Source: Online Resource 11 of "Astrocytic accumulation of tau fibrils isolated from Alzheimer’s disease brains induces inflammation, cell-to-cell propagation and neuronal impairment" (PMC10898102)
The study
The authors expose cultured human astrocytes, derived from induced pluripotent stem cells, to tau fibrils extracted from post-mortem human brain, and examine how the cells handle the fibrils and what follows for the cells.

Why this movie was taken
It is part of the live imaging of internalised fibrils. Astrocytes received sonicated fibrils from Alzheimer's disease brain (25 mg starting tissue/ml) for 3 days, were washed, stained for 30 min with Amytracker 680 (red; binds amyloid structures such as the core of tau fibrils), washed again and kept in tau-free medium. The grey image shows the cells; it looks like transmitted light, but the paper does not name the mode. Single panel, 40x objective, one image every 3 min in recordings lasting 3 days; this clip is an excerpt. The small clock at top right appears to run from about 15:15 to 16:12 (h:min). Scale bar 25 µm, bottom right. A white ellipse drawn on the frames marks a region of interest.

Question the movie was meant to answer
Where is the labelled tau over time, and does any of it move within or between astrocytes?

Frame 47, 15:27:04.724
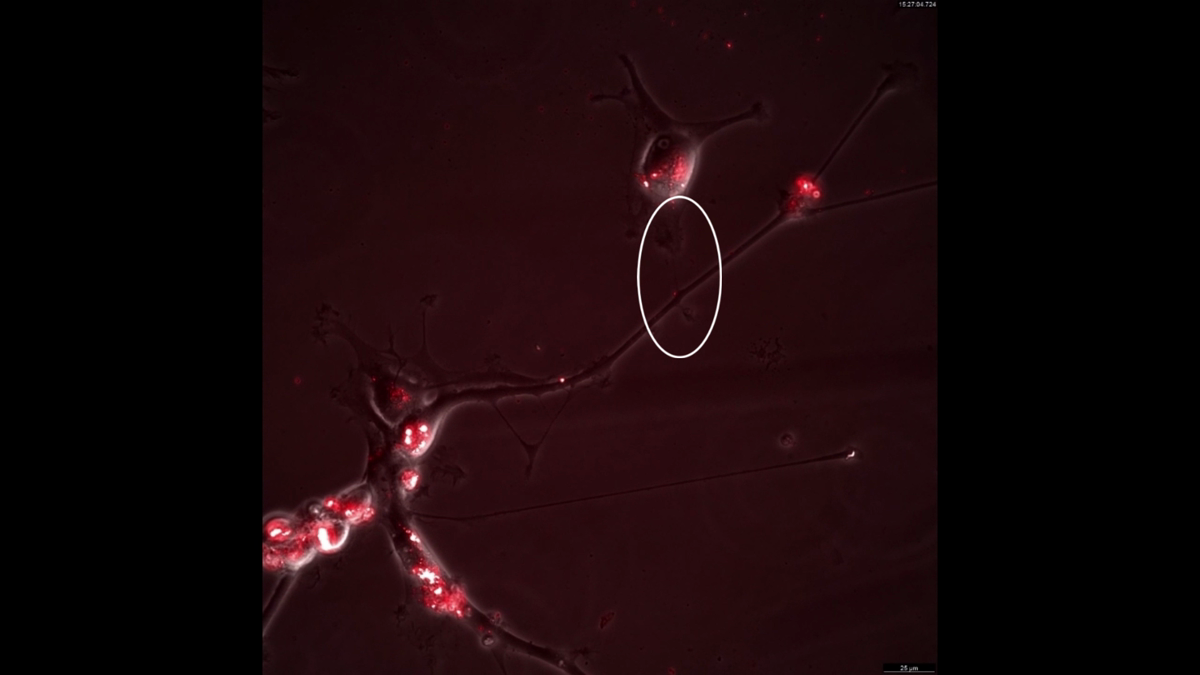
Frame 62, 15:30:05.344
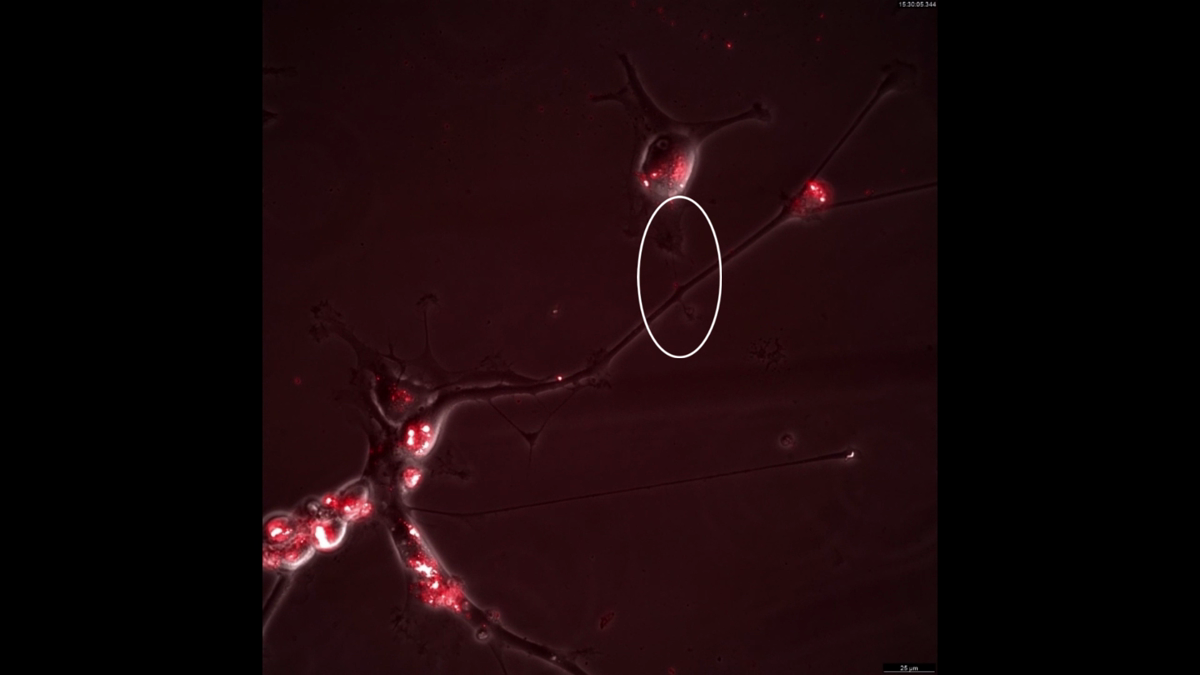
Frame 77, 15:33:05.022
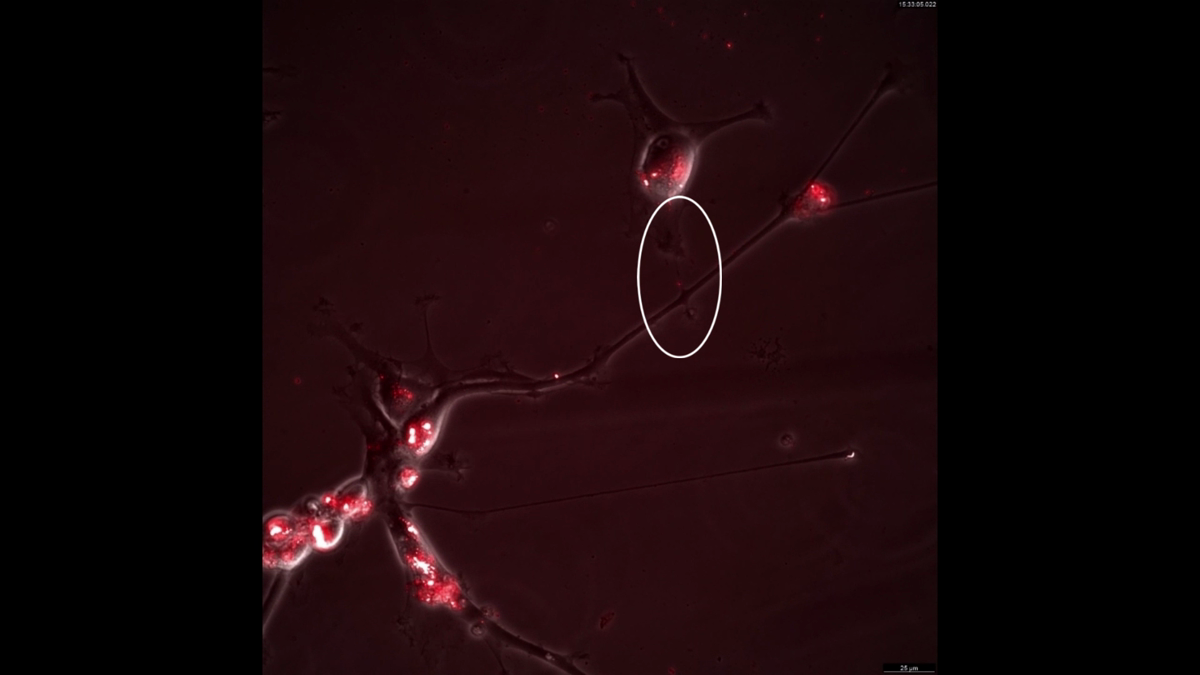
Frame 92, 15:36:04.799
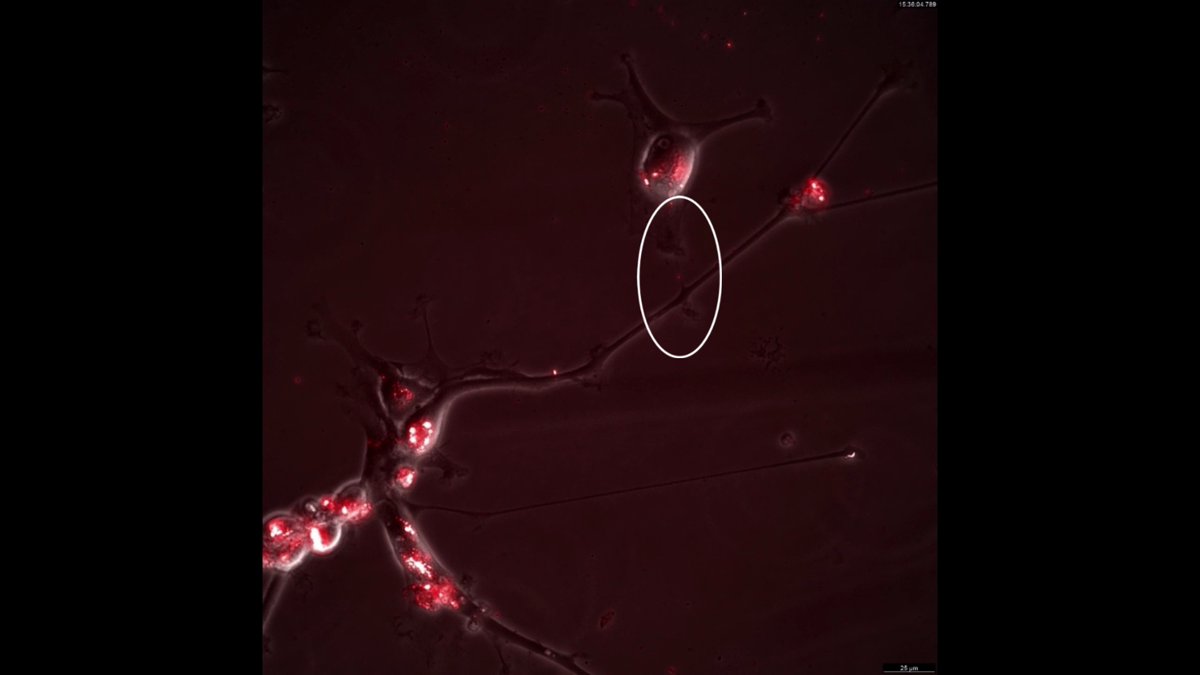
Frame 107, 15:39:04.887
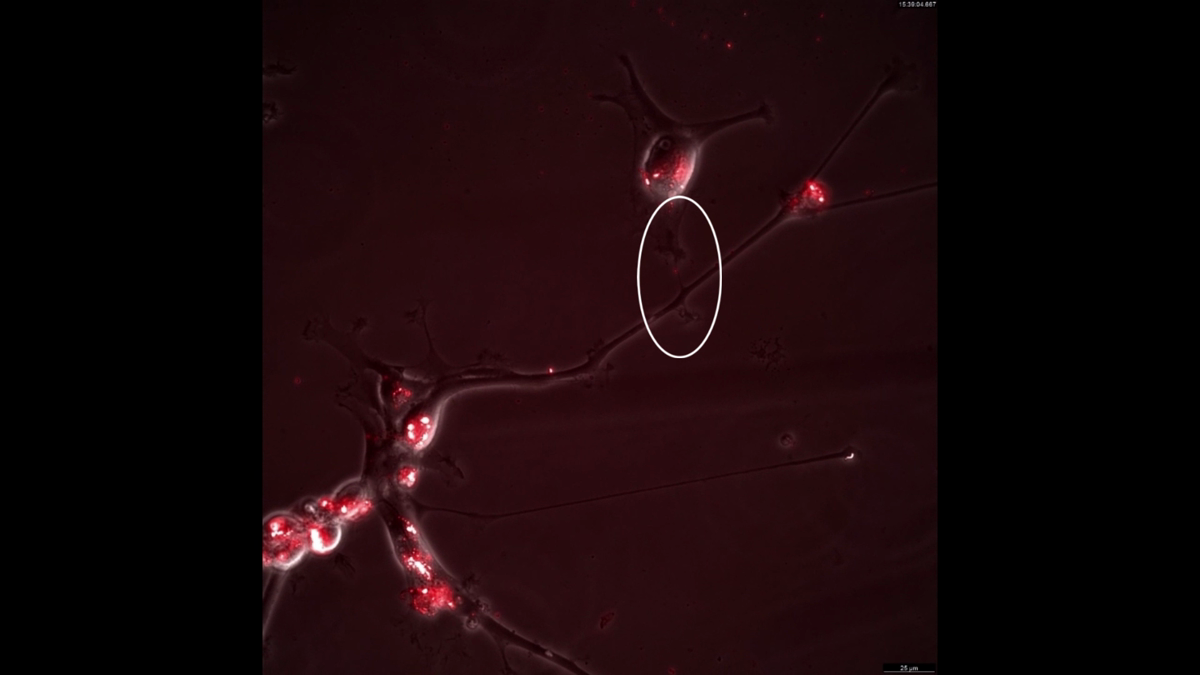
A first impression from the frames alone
The transferred punctum moves at near-constant slow pace on the thread and almost stops inside the sheet. Frames (from the notes): about 1 µm per minute until 15:51, then mostly shared movement with the cell from 15:57, stopping about 20 µm short of the body. Established knowledge: retrograde actin flow in thin protrusions has this order of speed and slows behind the leading edge, whereas microtubule motor runs are much faster. Inference: the particle may ride retrograde flow of a filopodium belonging to the receiving cell, which would make that cell an active collector rather than a passive recipient. Interrupted motor runs sampled every 3 min remain possible.

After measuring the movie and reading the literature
Tau speck crosses thread slowly between two astrocytes
In one filmed event, a speck of Alzheimer tau moved along a thin thread towards a second astrocyte at about 1 micrometre per minute and slowed gradually inside that cell's edge; what moved it, and which cell owned the thread, could not be determined.

The limits first. This is 1 speck on 1 thread in 1 movie. Nothing in it identifies the motor, the owner of the thread, or whether the speck is inside or on it, and the one in-movie test of a shared conveyor is not significant against a fair null.

What is seen is solid. A tau speck leaves the foot of a thread on one astrocyte's process and moves towards a second astrocyte. In 7 steps from 15:24 to 15:45 it averages 1.04 um/min (SD 0.25) and never runs backwards. Fixed debris barely moves. After reaching the receiving sheet it slows over about 12 minutes, to a net 0.31 um/min from 15:57. It does not stop on entry. About 60% of the later axial drift is shared with the cell by its inclusions, but under 10% by its outline. It ends about 19 um short of the soma.

Does this mean retrograde actin flow in a filopodium of the receiver? The speed permits it: tau in neuronal nanotubes averages 2.8 um/min and virus on actin flow 2.2. It permits microtubules equally: mitochondria in cardiac nanotubes average 1.05 um/min and need microtubules. Nor is slow steady movement special to the thread, since another speck on the donor's process moves at 0.5 um/min net, partly with the process.

The most interesting clue is a dark bead ahead of the speck in 5 of 5 images. Its tracked position is stable, and speck-based alignment beats the laboratory frame in 72 of 72 settings. But if any forward movement is allowed as the null, p is about 0.12, only 1 of 72 settings falls below 0.05, and 2 of 4 single pairs fail. The bead very probably moves forward too; that it keeps exact pace is unproved. Later beads show no steady flow. I therefore give actin carriage 0.40, motor runs 0.30, reeling in 0.20, and the receiver as collector 0.2.

The paper shows this event twice, in Fig. 3 and in a 7-panel phase-contrast montage, as nanotube transfer. I found no speed, slowing or bead reported. Against the movie clock, the last Fig. 3 panel should read 00:24, and the montage also spans longer than labelled; the inset scale bar differs from the movie's by 20-25%.

Verdict: the movement is confirmed; the mechanism cannot be told. The decisive test is 1-2 s imaging with an actin marker and a membrane colour in one cell only, with actin and microtubules inhibited separately.

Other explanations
1. Interrupted microtubule or other motor runs averaged by 3-min sampling: about 0.30. For: identical mean speed in a check, where movement was saltatory; faster behaviour is invisible here. Against: no reversals in 7 steps; a bead moving the same way.
2. Whole thread shortened or reeled in, carrying speck and bead: about 0.20. For: bead moves too; by eye the donor process is drawn to a peak. Against: thread still spans the gap to 16:12. Both my measurements of the peak failed.
3. Slow movement of cell processes in general, or other causes: about 0.10. For: the donor-process speck at 0.5 um/min net. Against as sole cause: the speck leaves the process and crosses a gap of about 20 um.
4. Stage drift or focus: under 0.03 (speck brightness steady at 809-1155).
Slowing on entry may be a slow lamellar actin zone, loss of track, docking or adhesion; after 15:57 part of the drift is the cell's own. Not separable.

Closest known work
Nearest, PMC5096005 (opened by keyword): tau fibrils move in neuronal nanotubes at 2.83 +/- 1.99 um/min, n = 17, called compatible with actin motility. Same cargo and order of speed. Left as new: one astrocyte example with brain-derived fibrils, the gradual slowing inside the receiver's sheet, and a possibly co-moving bead. 
PMC2518865 (opened by keyword): HPV on filopodia, 2.2 um/min, with actin speckles and inhibitors; the proposed mechanism is established there, with another cargo taken from the medium. 
PMC10276914 (opened by keyword): same astrocyte model, synthetic tau passes and moves towards the recipient soma; no speed in passages read. 
PMC5719970 (opened by keyword): alpha-synuclein between human astrocytes, reduced by latrunculin B. 
PMC5833423 (opened by keyword): microtubule and KIF5B transport in cardiac nanotubes, 17.5 nm/s; same speed, different engine. 
PMC9336677 (opened by keyword): review; no receiver-driven flow in passages read. 
PMC2535565, PMC13578904 (abstracts only): fast and slow actin zones; contraction of actin in nanotubes without myosin II.

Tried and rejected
Exact keeping pace of bead and speck: stated too strongly in my first draft; p = 0.012 against any-direction shifts and median 0.025 over 72 settings, but 0.12 against forward-only shifts, so narrowed to 'also moves forward'. Peak height of the donor process as a tension gauge: failed twice. Straight-line automatic thread fit: jumped to debris at 15:45, replaced by hand-guided tracing. Speed as evidence for actin alone: rejected. Single-pair matching: 2 of 4 failed. 281 frames as independent samples: only 20 are real. Searches for receiver-driven collection of aggregates: no direct match.

